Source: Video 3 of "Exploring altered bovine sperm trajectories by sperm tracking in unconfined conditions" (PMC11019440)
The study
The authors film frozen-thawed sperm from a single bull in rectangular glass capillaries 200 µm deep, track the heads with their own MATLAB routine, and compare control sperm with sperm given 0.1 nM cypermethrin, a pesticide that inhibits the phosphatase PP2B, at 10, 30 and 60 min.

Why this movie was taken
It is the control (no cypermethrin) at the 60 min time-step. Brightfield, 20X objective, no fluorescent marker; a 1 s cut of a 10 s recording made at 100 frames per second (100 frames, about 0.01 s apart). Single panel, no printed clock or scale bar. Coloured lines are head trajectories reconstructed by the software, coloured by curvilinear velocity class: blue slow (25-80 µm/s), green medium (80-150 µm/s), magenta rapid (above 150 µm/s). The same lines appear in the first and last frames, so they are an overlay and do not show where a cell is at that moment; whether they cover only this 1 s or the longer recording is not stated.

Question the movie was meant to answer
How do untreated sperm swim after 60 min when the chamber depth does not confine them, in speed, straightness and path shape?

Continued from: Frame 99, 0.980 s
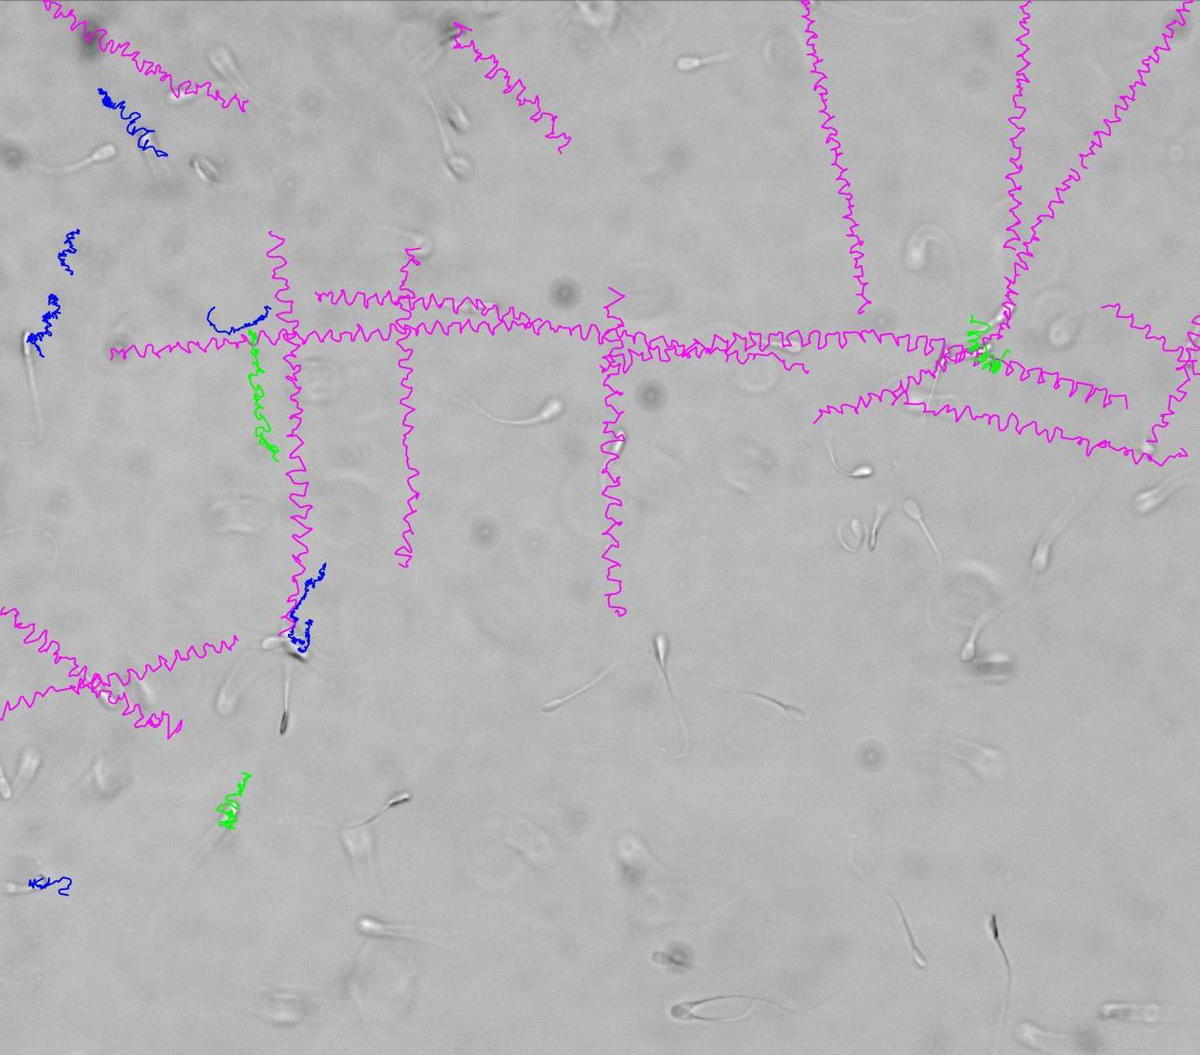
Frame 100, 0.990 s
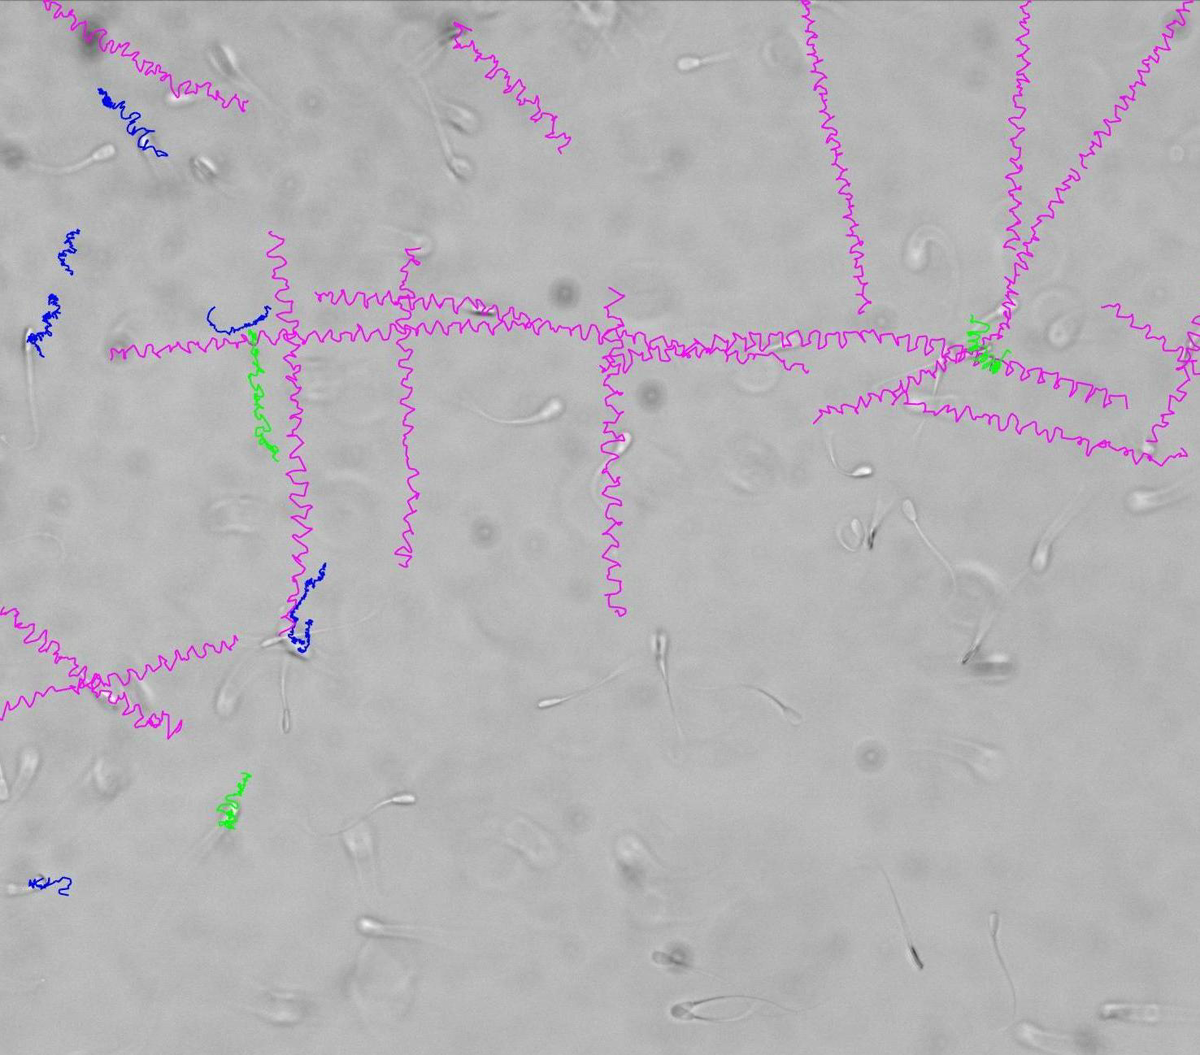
The swimming sperm are still rolling, each at its own phase, as the one-second cut ends. Three dark, edge-on heads turn pale while at least three others darken, including the swimmer beside the coil. One head to the right of that cell's level goes from a broad pale face to a thin dark edge in 0.01 s. A steady half turn in 0.05 s gives only about 36° per frame, so its spin is probably uneven, or a tilt sharpens the contrast. Another swimmer's tail goes from nearly straight to S-shaped, as a travelling or rotating bend would appear. The coiled and looped cells do not change.

This step is too short to measure progress. Since the first frame, the sperm on the rapid path has covered nearly eight head lengths of a line about 14 head lengths long, so the line probably includes later recording. The fairly straight zigzag of such paths fits rolling that averages out beat asymmetry, in those untreated cells that still progress.

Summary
Each sperm is driven by its own flagellum: dynein motors bend the axoneme, the wave pushes the cell forward, and its out-of-plane part probably rolls the flat head. By 0.070 s, swimmers were turning between face and edge, and by 0.130 s one tail had reversed its bend in about 0.04-0.05 s. The pair's left sperm returned to a dark edge about every 0.07 s from 0.270 s to about 0.91 s, while others repeated nearer 0.05 s.

Over the whole cut, that left sperm advanced about nine head lengths, the sperm on the rapid path nearly eight, and the cells below the pair about seven. With bull heads a little over 9 µm long (PMC9832681), these are roughly 85, 70 and 60-65 µm/s net, somewhat below the 94 µm/s reported for bull sperm away from surfaces (PMC4667638). The pair's right sperm kept beating but gained almost nothing, and coiled or looped cells stayed still. Untreated sperm after 60 min therefore range from progressive to beating in place to immotile.

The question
The movie answers partly. Many untreated sperm still swim, with nearly straight average paths and a side-to-side zigzag. Frames 0.000, 0.310, 0.600, 0.760 and 0.990 s show steady advance along one rapid path, whose head crosses from side to side and back about nine times a second. That sperm covers a little over half its line in this second, so the line includes later recording. The drawn zigzag is about twice as long as the straight advance, so its 70 µm/s net corresponds to roughly 150 µm/s along the head's path, at the lower limit of the rapid class. Slow cells make short, tangled paths.

Depth excursions appear as fading (0.160, 0.230 and 0.620 s), but depth is not measured. Several clear swimmers have no drawn path, and without a scale bar, treated sperm or a shallow chamber, effects of cypermethrin or confinement cannot be judged from this movie.

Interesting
First, the pair's right sperm sweeps its midpiece steadily, about 14-15 times a second, through the whole cut, yet neither rolls clearly nor progresses (clearest at 0.830-0.980 s). Its head is probably stuck flat to a surface; I am moderately confident. In mouse sperm, tethering at the head base likewise prevents rolling (PMC4354980). Coating the capillary to prevent adhesion and focusing on its walls would test this.

Second, each swimmer seems to keep its own rhythm. In a cell well below the pair, solid and outlined edges alternate about every 0.05 s and its head swings sideways once per 0.10 s, so one edge is probably half a cycle: either half a turn or one side of a rocking motion. Spin may also be uneven: one head went from face to thin edge in 0.01 s (0.990 s). I am fairly confident about different rhythms, less about uneven spin. Filming at 500 frames per second or faster with a one-sided head marker would separate full turns from rocking and roll from beat.

Third, the same lower swimmer repeatedly runs edge, fade, face, its tail sometimes fading too (0.410-0.480, 0.620 s). Roll may be locked to a helical path; confidence is moderate because tilt also alters contrast. Holographic 3D tracking would test it.

